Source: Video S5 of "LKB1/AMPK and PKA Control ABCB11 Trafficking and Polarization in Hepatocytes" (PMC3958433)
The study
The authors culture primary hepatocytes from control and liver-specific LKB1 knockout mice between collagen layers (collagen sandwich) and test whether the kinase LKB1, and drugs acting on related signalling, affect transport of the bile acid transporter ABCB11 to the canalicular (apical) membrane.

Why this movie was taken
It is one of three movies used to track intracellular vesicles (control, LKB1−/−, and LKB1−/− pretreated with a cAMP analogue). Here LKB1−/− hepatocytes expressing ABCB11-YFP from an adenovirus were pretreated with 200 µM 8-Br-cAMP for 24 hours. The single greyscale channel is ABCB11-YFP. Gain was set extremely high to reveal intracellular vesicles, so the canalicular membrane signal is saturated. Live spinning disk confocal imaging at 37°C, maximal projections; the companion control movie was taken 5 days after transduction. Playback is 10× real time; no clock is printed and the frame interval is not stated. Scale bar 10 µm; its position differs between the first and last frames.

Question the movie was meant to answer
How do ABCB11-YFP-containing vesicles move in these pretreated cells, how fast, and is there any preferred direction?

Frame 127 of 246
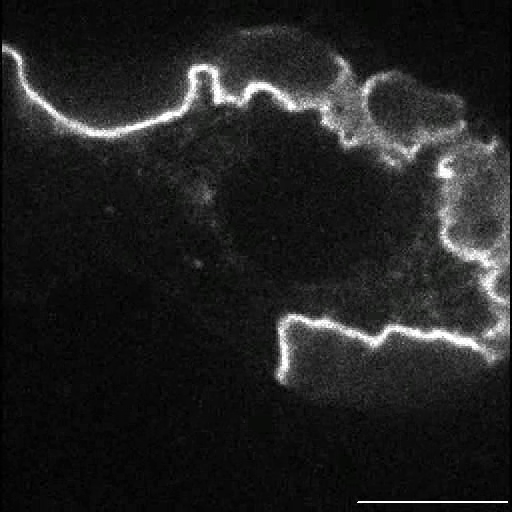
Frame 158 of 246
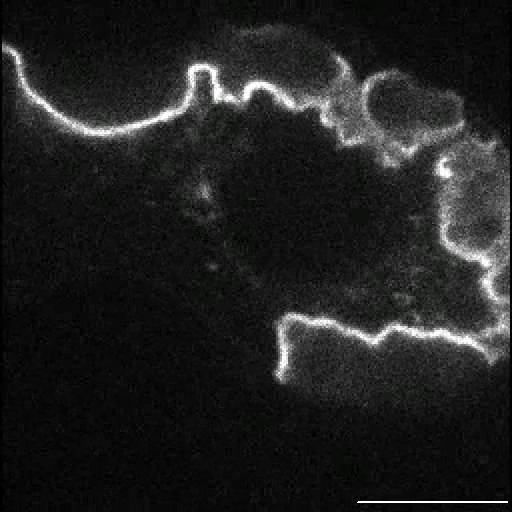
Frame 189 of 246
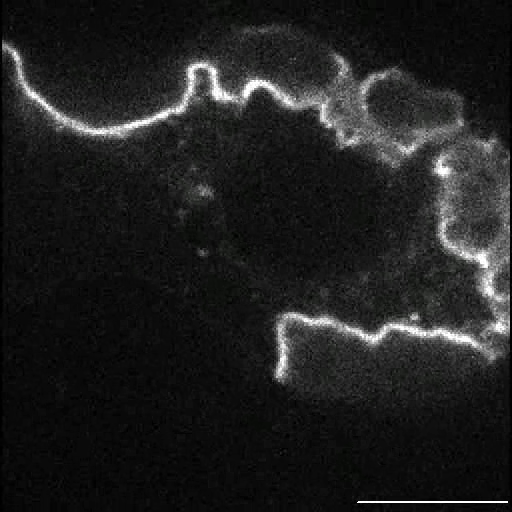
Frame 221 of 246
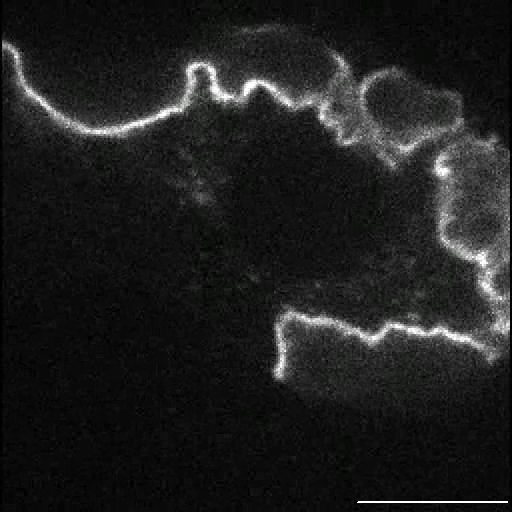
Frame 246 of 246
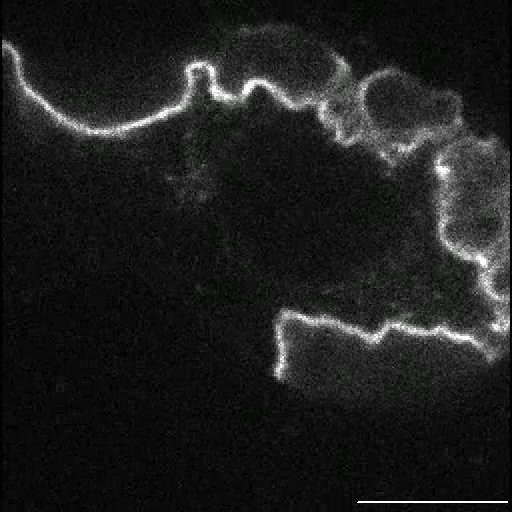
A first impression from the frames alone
A docked ABCB11 carrier brightens, briefly bridges to the apical border, then persists at about half its signal. Seen: one compact spot stays about 1 µm from the border through roughly 100 file frames. It grows more distinct to about frames 190-193 while the surroundings dim, and looks joined to the border around 192-198. It is then weaker and elongated along the membrane (204-239), and blurs into a streak at 246. Established: microtubules hand endosomes to actin near canalicular membranes. Inference: a long-lived subapical station may pass on part of its ABCB11 through a transient tubule or pore and survive, rather than collapsing fully into the membrane. Tubulation, splitting or a focus change would look similar in a maximal projection.

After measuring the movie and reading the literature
A bile-pump spot spreads beside the membrane
One bright spot carrying the bile acid pump lingers just under a liver cell's bile-facing membrane and then dims as it widens, but its faint link to the membrane is barely above the expected blur, and delivery of its cargo is neither shown nor excluded.

Hepatocytes keep a reserve of the bile acid pump ABCB11 just beneath the canalicular membrane. The first reader proposed that one carrier docked there, bridged to the membrane, passed on half its cargo and survived. The decisive tests cannot be run on this file: it is a maximal projection of one channel, the membrane is partly saturated, and no marker or pH-sensitive tag is present. What follows concerns one spot in one cell.

The spot is real. It stands out from about frame 152 to 241, roughly 1 µm from the membrane, and a blind detector follows it for 72 unique frames. Its peak rises about 2.5-fold while the movie fades. Since 84 of 246 frames are near-copies, the bridge rests on three or four images.

The halving is a statement about the peak. From 187-193 to 206-213 the core drops 42%, while lateral spread doubles and a second maximum appears to the left. The fall shrinks as the box widens: 33-37% within ±4 px, but between -12 and +19% change within ±12 px. The signal therefore spread out. That the total was conserved is a weaker statement, because the measurement error is about 14-30%.

Several measurements go against this reading. Just after the bridge the core had already lost 26% with little widening, and one of four backgrounds gives a 40% lower total. The left maximum fades by 218-219 and could be a visiting carrier. By 215-227 the total is down 20-33%. Where that signal went is unknown.

The bridge is weak. Moving the same spot to its measured position explains part of it and a symmetric tail explains all of it; the excess is at most about 2.5 SD. The adjacent membrane does not detectably brighten, though saturation would hide a small gain.

In the other movies, one spot in control S3, chosen by eye, changed from spread to compact with little change in total over that step, although its total had risen 38% a step earlier. No bridge with lasting loss was seen in S3 or S4, but S4 could not be tracked.

The source paper reports velocities, FRAP recovery and a submembrane pool, not this event. A Rab11-positive subapical ABCB11 compartment is known; partial fusion is documented in neurons. Spreading or splitting of such a compartment is the likelier account, with delivery unsupported but not excluded.

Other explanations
(1) Partial or kiss-and-run delivery. For: connection in 3 consecutive unique frames, core down 26% by 201-204, total down 20-33% by 215-227. Against: no membrane gain, connection explicable by blur, wide-box total not clearly lower at 206-213. Partial saturation would hide a small gain. About 0.1. (2) Axial movement in or out of the imaged depth. For: explains brightening, the early core fall and the late loss. Against: does not by itself give two maxima. About 0.2. (3) An unrelated second carrier passes on the left at 209-213 while the first loses signal for another reason; about 0.15. (4) A second vesicle or short tubule makes the bridge: possible, about 0.2 for the bridge alone, which overlaps the others. (5) Repeated frames and block compression: 84 of 246 frames are near-copies, so the bridge is 3-4 images; the spot itself is not an artefact.

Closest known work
Nearest opened: PMC3958433, same cells and movie, a Rab11a recycling pool and submembrane vesicles, but no single-carrier history at the border. PMC7924332 (opened by passages): ABCB11 cycles between the canalicular membrane and a Rab11-positive subapical compartment, citing Wakabayashi 2004 and 2005 (not opened). PMC4217495 (opened by passages): persistent, partial receptor exocytosis in neurons with reopening pores, shown by pH-sensitive tags and TIRF; nearest to the reader's mechanism, with evidence absent here. PMC4873671 (search opening only): apical recycling of Megalin in MDCK cells. Left as new: only the brightness and width history of one spot in one cell.

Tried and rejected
My earlier statement that total is unchanged through 213 was narrowed: a box-width test and pre-event noise show it holds only for wide boxes and within error. A single-Gaussian total was rejected where width hit its bound. The first bridge z-score (2-2.8) ignored the spot's tail and was replaced by templates. The near/far asymmetry test was biased by membrane glow. A blind census of long border tracks (at least 20 unique frames: 40 in S5, 34 in S3, 3 in S4) is not used as a count of carriers, because the search zone covers both sides of the membrane and membrane texture. The S4 single-spot track wandered. Seconds and speeds were not computed because no frame interval is stated.

